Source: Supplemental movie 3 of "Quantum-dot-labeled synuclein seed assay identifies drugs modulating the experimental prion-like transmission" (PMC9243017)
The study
The authors inject sonicated alpha-synuclein fibrils ("seeds") tagged with quantum dots into the right striatum of 8-week-old male C57BL/6J mice, cut living 200 µm coronal slices 1 h later, and film and track the seeds under various drugs.

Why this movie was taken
It belongs to the tests of axonal transport motors. The region analysed lies where the corpus callosum exits into the hemisphere opposite the injection; imaged regions contain corpus callosum, striatum and cortex, which are not labeled in the frames. Grey is bright field; magenta is quantum-dot fluorescence (about 705 nm). Later frames carry tracking overlays (TrackMate), with spots and coloured track lines; in the paper's tracking figure, line colour shows speed. The final frame is titled as dynein inhibitor plus tracking, with an arrow to the right marked "Retrograde". The inhibitor (ciliobrevin D, 100 µM) was bath-applied, and imaging followed 30 min later. Images were taken every 20 s; the first frame has a clock at 0m00s and a 50 µm scale bar. The exact order of segments between first and last frames is uncertain.

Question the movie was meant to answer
How do the seeds move in this region, and does a dynein inhibitor alter their number, speed or direction?

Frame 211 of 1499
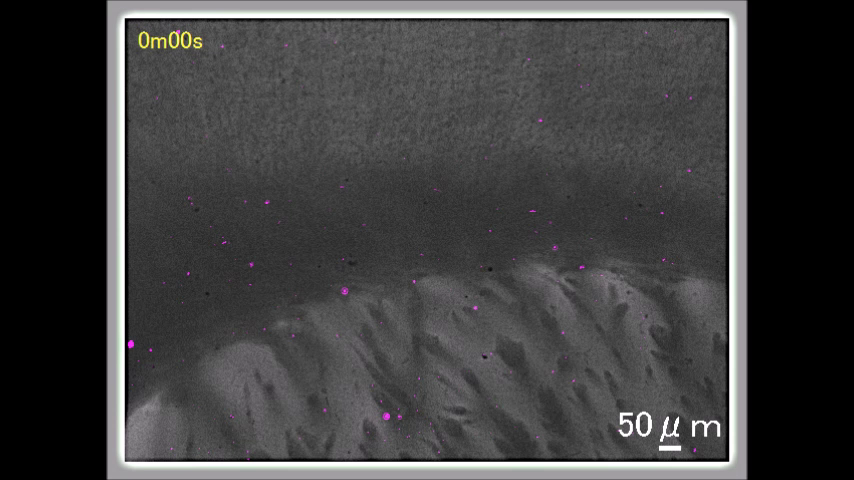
The slice holds three linked tissues. Cortex lies above, with finely grained neuropil; the corpus callosum crosses the middle as a dark band, because packed myelinated axons scatter transmitted light; and striatum lies below, its paler neuropil pierced by dark myelinated fibre bundles. Callosal axons connect the hemispheres. Inside axons generally, kinesins carry cargo outward along microtubules and dynein returns it toward the cell body, so a seed taken up near the injection could reach this side by dynein in axons of neurons seated here, or by kinesin in axons arriving from the injected side.

Quantum-dot-tagged seeds are already in all three tissues, mostly as sparse, separate puncta, with a few much larger spots that are probably clusters. Several in the callosum look slightly elongated along the tract, which would suit seeds within or between axons, but bright field cannot resolve single axons or show whether a seed is intracellular. Reaching the far hemisphere so soon after injection is compatible with fast axonal transport, though fluid flow between fibres could also spread seeds.

At 0m00s this is only a starting distribution: no motion can be read yet, and the frame does not state the drug condition. Ciliobrevin D, which blocks dynein's ATPase, will test how much movement needs that motor.

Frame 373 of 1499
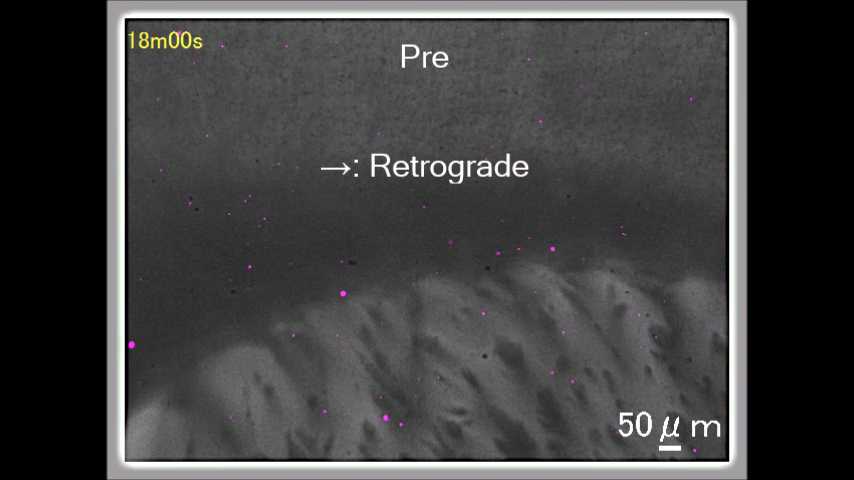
Before the inhibitor ("Pre"), the callosum carries a stream of seeds in the direction the authors mark retrograde, which leads away from the midline into this hemisphere. Consecutive 20 s images allow single seeds to be followed. One bright seed crosses about 600 µm in 140 s, roughly 4.4 µm/s, and many others run along the fibres at about 1-5 µm/s. Apparent steps the opposite way are no commoner than chance pairing of seeds would give.

Other callosal seeds stay parked. One bright seed near the striatal border holds its place for all 18 minutes, and at least two first seen at 8-9 minutes also stay, while the large clusters never move. Slice drift is therefore excluded, and neighbours moving at different speeds fit individually carried cargo better than uniform flow. Still, quantum-dot-tagged BDNF, a dynein cargo in cultured axons, runs at about 1.5 µm/s between pauses [PMC9008462], so the fastest seeds are surprising and flow between fibres remains possible. Motion during capture may explain part of the elongation noted at the start.

Small striatal spots roughly halve within 10-15 minutes, without drug, as the bright-field image softens; focus or fading probably contributes.

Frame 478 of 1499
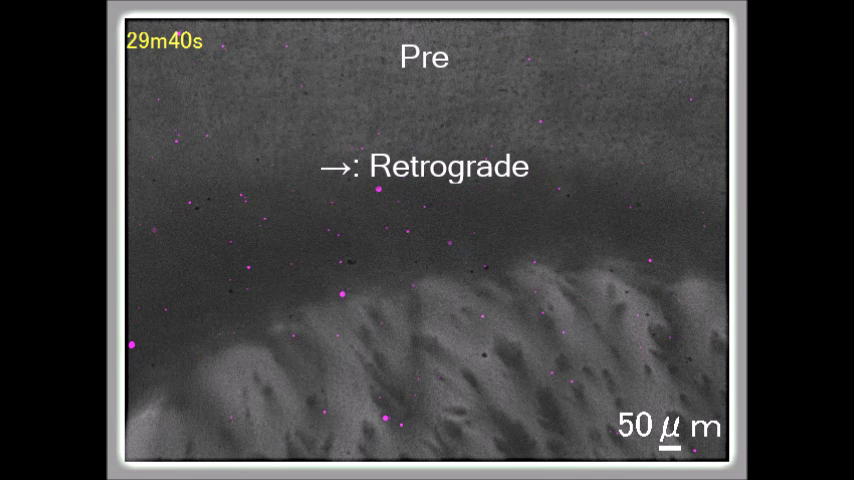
Still before the inhibitor, a stalled seed starts moving and a moving seed stalls, so movement and rest are states that one seed can switch between. The bright seed on the callosal-striatal edge, parked for the first 18 minutes, sets off at about 18m40s and runs retrograde, covering roughly 240 µm by 20m20s, about 2.4 µm/s. Later a large seed runs retrograde through the upper callosum from 26m40s, covers about 410 µm in 100 s, about 4 µm/s, then stops by 28m40s and stays put to the end. Consecutive 20 s images support each identity, as position, brightness and heading change smoothly.

Stop-and-go along one path is typical of motor-driven cargo that detaches, is tethered or meets an obstacle. A loose seed catching between fibres in a current could also stop and start, and 4 µm/s is fast beside the roughly 1.5 µm/s of quantum-dot-tagged BDNF in cultured axons [PMC9008462].

Smaller callosal seeds keep passing retrograde at about 1-3 µm/s or faster, beside others that stay fixed. New arrivals after nearly half an hour suggest continuing supply from upstream.

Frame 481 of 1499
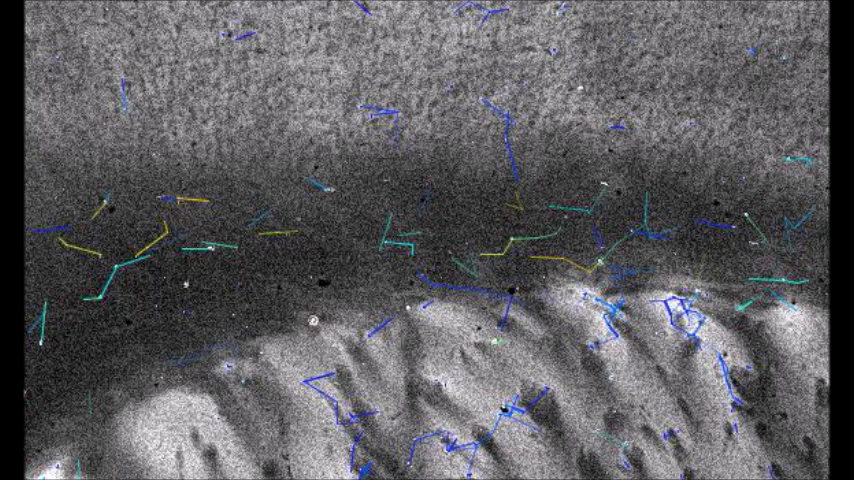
Tracking is now laid over the same pre-drug recording, restarted from its beginning, and it separates white from grey matter. The seeds lie where they lay at 0m00s. In the callosum several paths run nearly straight along the fibres, pass through fluorescent seeds and, if the usual scale applies, fall in a faster class than the striatal ones. That agrees with the seeds seen streaming along the tract without tracking, as expected where aligned axons give motors long parallel microtubules.

The striatal paths are a different matter. Many outline dark myelinated bundles, or join dark specks, where there is no quantum-dot signal; few of their points lie near a seed. The tracker has probably taken tissue contrast for seeds, so these short, looping lines say little about seed movement in striatum, where visible seeds mostly hold still.

Not every callosal path suits one axon either, since several bend sharply or cross the tract. With 20 s between images and crowded seeds, the tracker can join different seeds, and a path drawn whole does not show which end came first.

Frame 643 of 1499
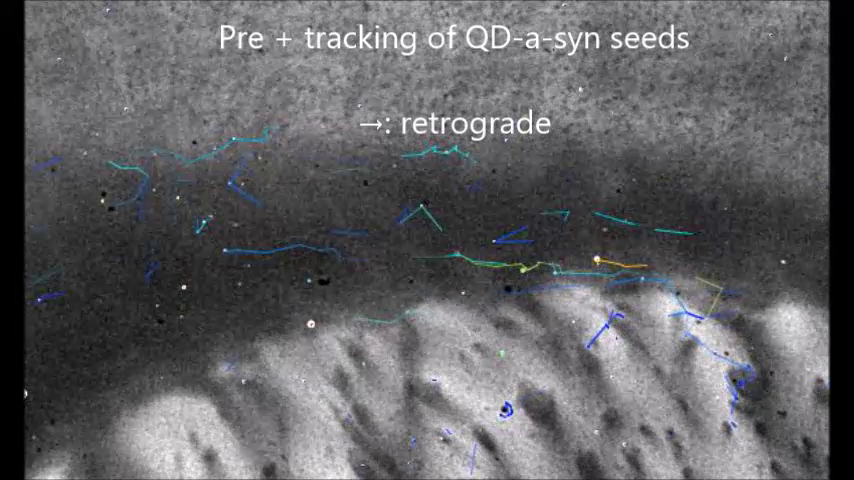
The label confirms that this replay is the pre-drug state, so the transport traced here is the baseline for dynein inhibition. Callosal seeds now carry longer, more continuous paths. Several lie nearly end to end along the callosal-striatal edge, and others follow the cortical border. That fits cargo following fibre lanes, probably axons, though extracellular spaces between fibres would guide seeds similarly.

The bright seed parked on the striatal edge already carries a fast-class path leading retrograde. This is not a false link: the overlay draws ahead, and the path matches the run this seed makes from 18m40s. Earlier fast lines that converged on it while it stayed parked are more doubtful, and probably joined it to seeds passing close by.

In striatum, one path apparently bends in from the edge, but it runs by way of dark specks and bundle edges that carry no fluorescence, so it is weak evidence that seeds leave the tract. The line that retraces the same short oblique stretch joins such sites too. Fewer of these lines appear late, probably as tissue contrast softens, which is no measure of striatal transport.

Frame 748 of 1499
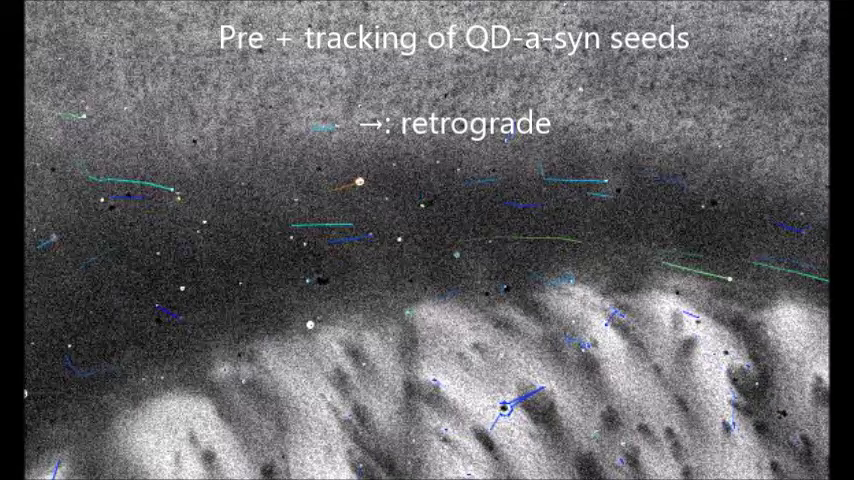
At baseline, before dynein is blocked, callosal seeds move mainly retrograde, and the replay's tracks now show this. The bright seed on the callosal-striatal edge, earlier parked, advances that way in successive positions at about 2.4 µm/s. The large seed in the upper callosum then does the same along a fast-class track, at about 4 µm/s, and stops. In the last tracked frame, several nearly straight tract-aligned paths end in a seed at their retrograde end, so those seeds have just arrived there. This directional bias is hard to get from diffusion, and suits dynein-driven cargo in axons whose cell bodies lie in this hemisphere, though flow between fibres could also favour one direction.

Other callosal tracks zigzag across the tract or bend sharply, more like switched identities or extracellular wandering than one axon. In striatum, lines run repeatedly to and from a fixed dark speck rather than a seed cluster, which strengthens the case that the tracker follows tissue contrast there. Tracks thin out by the end, probably because the display has no later positions to draw, so this need not mean that transport slows.

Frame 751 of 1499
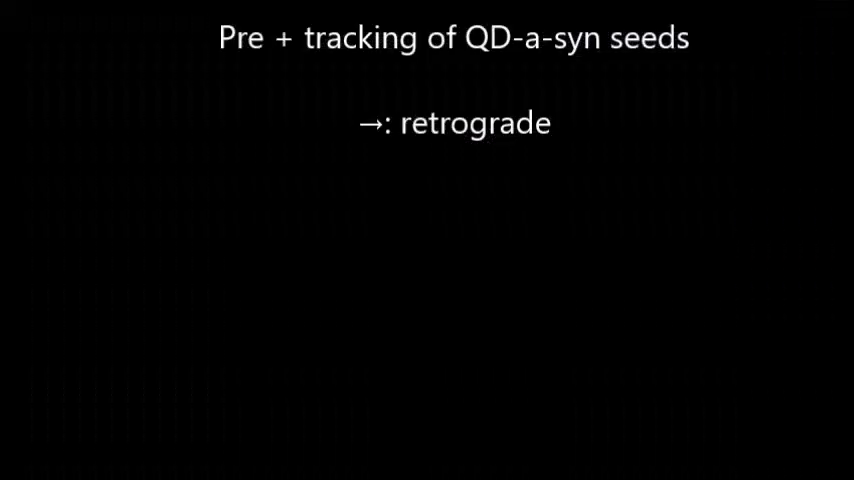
The tissue did nothing new here: the pre-drug recording ends and the picture goes blank while its title remains, so the loss of every seed at once is an edit and not clearance or arrest. Ending this abruptly also supports my reading that the last tracks thinned because the recording was running out.

The baseline to carry forward is a callosum where some seeds run along the fibres, mainly retrograde, beside others that stay fixed, with mostly local or doubtful movement in grey matter. If dynein drives those runs, ciliobrevin D should leave fewer or slower retrograde tracks while fixed seeds remain. Flow between fibres should be largely unaffected. Anterograde runs may also suffer, since in other axons blocking dynein often impairs kinesin transport too. A fall could also reflect slice ageing or dwindling seed supply, as the drug recording comes later.

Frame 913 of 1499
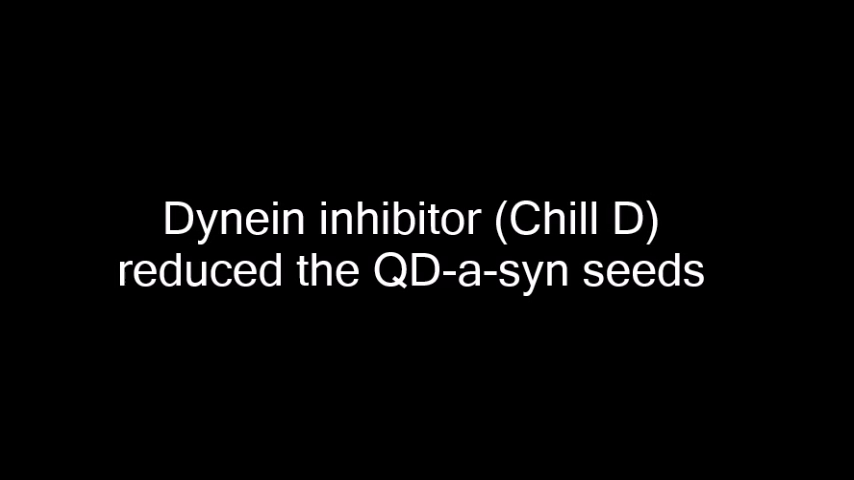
The tissue is not shown here: a title card separates the baseline from the drug recording and states the authors' conclusion that the dynein inhibitor ("Chill D", presumably ciliobrevin D) reduced the seeds. No frame yet supports that.

The claim concerns seed number, which is not the same as speed. If dynein simply stalled, seeds already in callosal axons should stop and stay visible, so blocked transport alone would not empty the field. A lower count would need fewer seeds arriving from upstream while those present leave by another route, such as kinesin transport, diffusion or washout, or are degraded. It could also mean that only moving, tracked seeds were counted.

The most telling comparison will therefore be between mobile callosal seeds and the fixed clusters and grey-matter seeds. Loss of mainly the mobile class would point to dynein, while an equal loss of both would suggest fading signal, a focus shift or dwindling supply during the 30 minutes of drug exposure.

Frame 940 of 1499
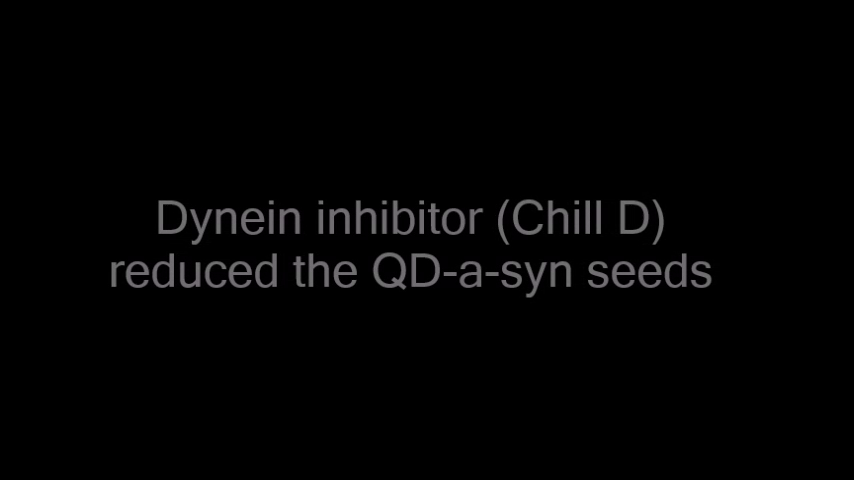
The slice is still out of view, and only the title card fades, so nothing can be said yet about seeds or motors under the drug, and the claim of fewer seeds remains untested here.

The response to ciliobrevin D will not be seen as it develops. By the study's protocol, the drug soaks into the slice for 30 minutes before imaging resumes, so any halt of dynein, and any exit of seeds already in the callosum, will probably have happened off camera. The next segment can therefore show only a later state to set against the baseline. It cannot show whether seeds stopped first and then disappeared, or simply ceased to arrive, which would have helped separate a stalled motor from a dwindling supply.

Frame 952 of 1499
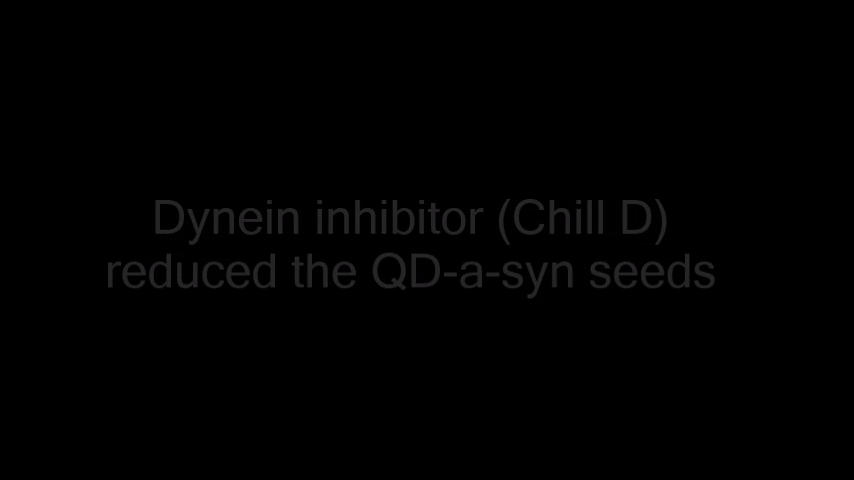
The slice remains out of view while the title card fades almost to black, so this interval shows nothing about the seeds or about dynein, and the stated reduction is still untested.

When the tissue returns, one caution applies to any drop in seeds. Bath-applied ciliobrevin D reaches every cell in the slice, including glia, and in other cells dynein also moves endosomes and lysosomes. A change in seed number or position would therefore not by itself place the seeds inside callosal axons. A selective loss of the straight, mainly retrograde runs along the tract would be more specific evidence for that.

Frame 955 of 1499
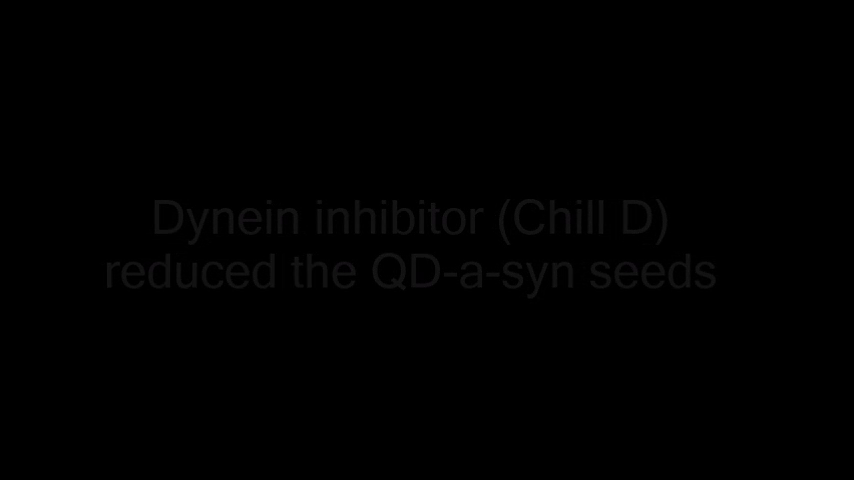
The slice is still hidden while the title card fades out, so no seed, axon or motor can be followed here, and the stated reduction remains a claim rather than something this movie has shown. The loss of light belongs to the edit and says nothing about the quantum dots or the tissue.

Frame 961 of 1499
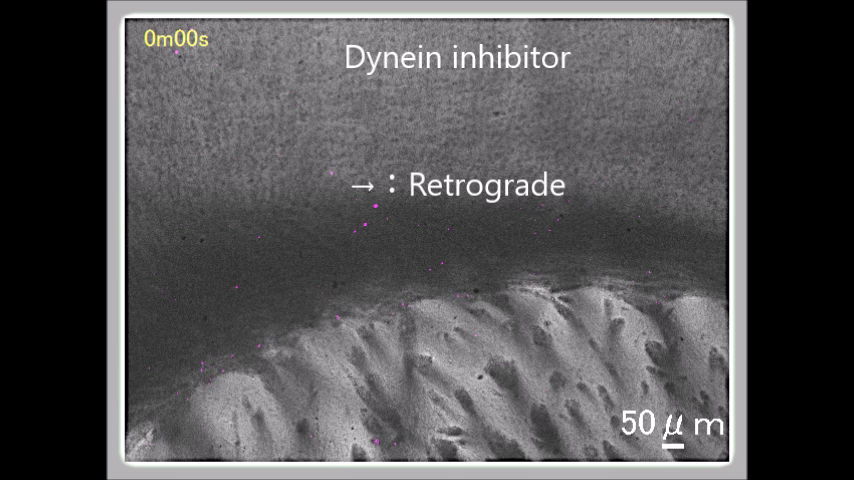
With dynein inhibited, the callosum still contains seeds, so 30 minutes of drug (by the protocol) has not emptied it. The clock restarts at 0m00s. Small, sparse puncta lie in the tract and along its striatal edge, where an upstream row is already present, with a few brighter ones near the cortical border. Cortex and striatum hold few. Seeds remaining in the tract would suit cargo stranded by a stalled motor, but equally seeds that never depended on dynein.

The myelinated bundles match those at baseline, so this is the same field, shifted by some tens of micrometres. Both the cluster at the callosal-striatal border and the one in striatum that stayed fixed before the drug are still at their anatomical places, but about two to five times dimmer. Fixed seeds depend on no motor, so this dimming points to fading, focus or display settings, and part of the apparent loss of faint seeds must come from the same source. One frame shows no motion, so whether the retrograde runs have slowed or stopped remains open.

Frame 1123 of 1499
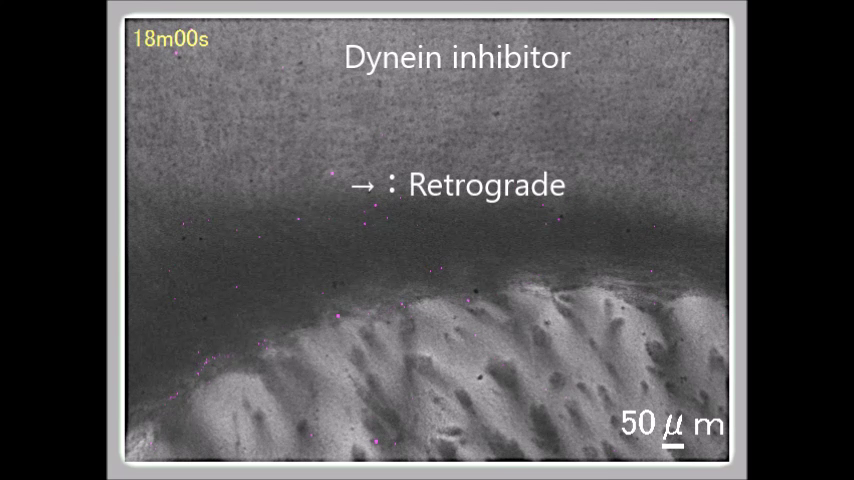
With dynein inhibited, the callosum behaves like a place where seeds sit: over 18 minutes no seed makes a run of the baseline kind between successive 20 s images. Baseline seeds dimmed to a third would still show dozens of such steps, so fainter signal alone does not explain their absence. Several callosal puncta and one seed each in cortex and striatum keep their positions, so the slice is not drifting.

One seed near the cortical border creeps steadily against the retrograde arrow from the first frame. It covers about 55 µm in the first 6 minutes, nearly rests until 12, then moves about 65 µm more by 18 minutes, roughly 0.2 µm/s. Kinesin cargo that mostly pauses could do this, as could slow extracellular drift. A seed on the striatal edge shifts retrograde only about 20 µm, which may be passive.

Faint puncta within the tract thin out over the first few minutes and return from about 10 minutes, without visible travel, so blinking, focus or image quality alters the count. The upstream edge row keeps about ten seeds, some brightening in place, which shows no clear build-up of stalled arrivals.

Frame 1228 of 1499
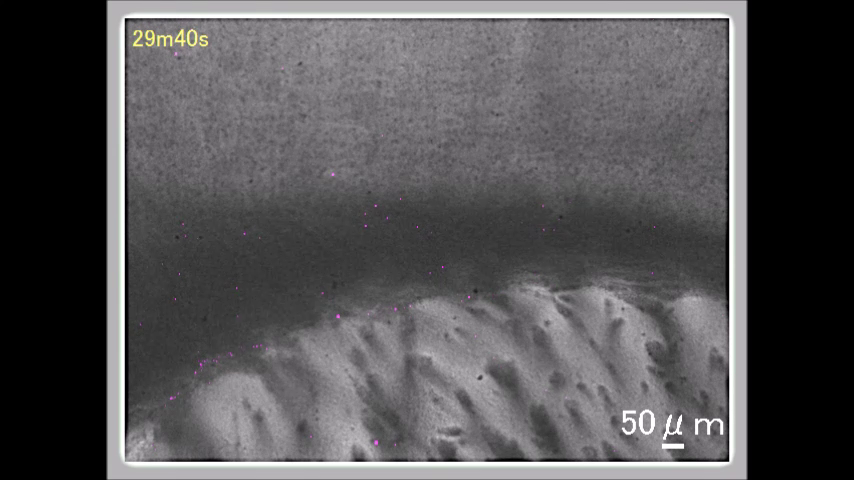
With dynein inhibited, most callosal seeds stay parked, but one keeps travelling against the retrograde direction. It is the seed seen moving that way earlier, followed without a break at 20 s steps: it now covers roughly another 125 µm along the tract, at about 0.2 µm/s, which brings its total to about 250 µm since the first drug frame. Nearby seeds stay put, so the slice is not drifting. So slow an average suits kinesin cargo that pauses often, though local flow between fibres could also carry a loose seed.

No seed makes a retrograde run like those at baseline, even between consecutive 20 s images. The pair in the lower callosum, the two near the cortical border and the bright striatal-edge seeds all hold position, as expected if dynein has stalled or they were never motor-bound. If flow between fibres had carried the fast baseline seeds, it too must have ceased. Faint callosal puncta still come and go, some at nearly the same sites, so blinking or focus may account for part of this turnover. The upstream edge row persists without clearing.

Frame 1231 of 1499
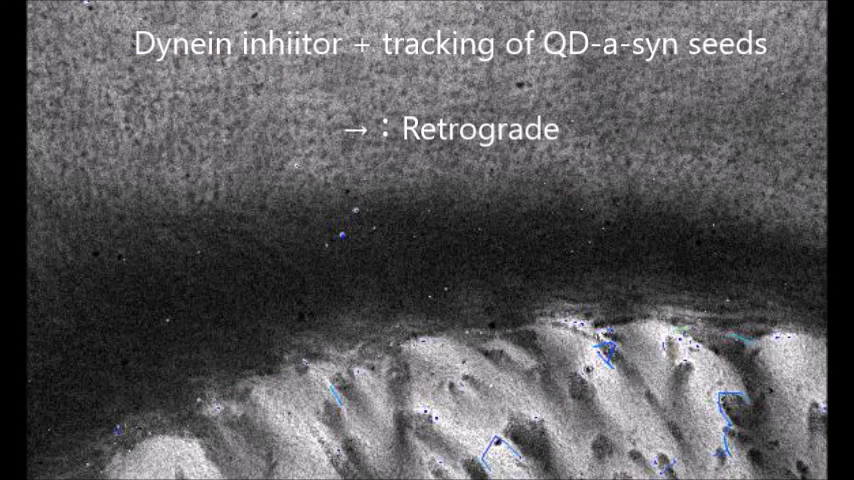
With dynein inhibited, the tracking shows almost no transport along the callosum as the drug recording restarts. Only one callosal seed is clearly marked, beside the cortical border, and it has no path. It belongs to a pair parked at the same place at 29m40s. Other callosal puncta and the cortical seed also match their earlier sites, so this is the same field replayed with tracking, and those seeds are largely immobile. That is what stalled dynein, or seeds never bound to it, would give. The baseline replay carried many callosal paths in its very first frame, because the overlay draws ahead, so their absence here is informative, provided that the tracker detects these dimmer seeds.

Most marked spots lie in striatum, where the untracked recording showed very few quantum dots. They cluster in bright neuropil, and several paths bend around the edges of dark myelinated bundles, so the tracker is picking up tissue contrast. These tracks say almost nothing about seeds, and similar lines beside the same bundles at baseline are to be discounted too.

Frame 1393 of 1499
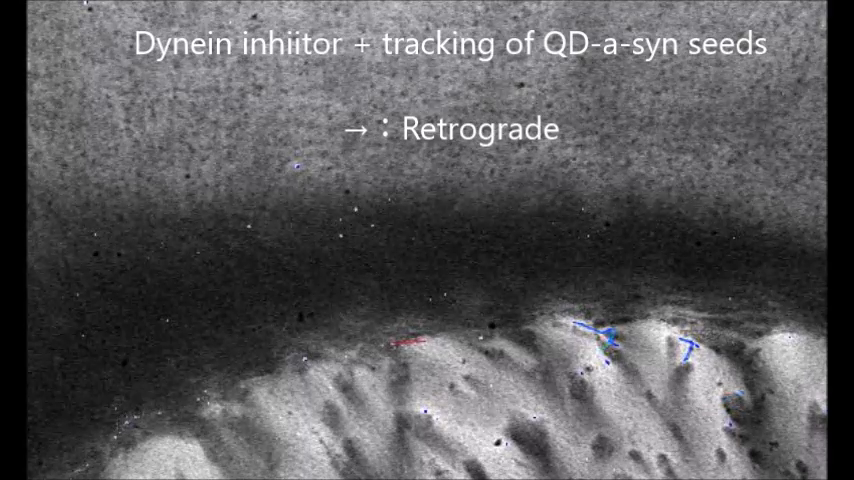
With dynein inhibited, the callosum still shows almost no tracked transport, and most of its visible seeds stay parked. The pair near the cortical border and the two in the lower callosum hold their places, while small puncta remain on the upstream striatal edge, as in the untracked recording. One short track appears late along the callosal-striatal border. It runs with the fibres and, on the usual scale, belongs to the fastest class, but the untracked images of the same minutes show only a small group of seeds parked at one end and none travelling along it. It is therefore probably a false link among those flickering seeds and tissue contrast, and no evidence of residual dynein.

The tracker also misses real seeds: the callosal one marked earlier remains visible but loses its mark, and the slow traveller seen without tracking gains no path. Few tracks therefore do not prove few moving seeds; the untracked images, which show no fast run either, are the better evidence. Striatal paths keep reconnecting the same fixed sites beside dark bundles, as tissue contrast would. Those marks thin out, so counting them would exaggerate or invent seed loss.

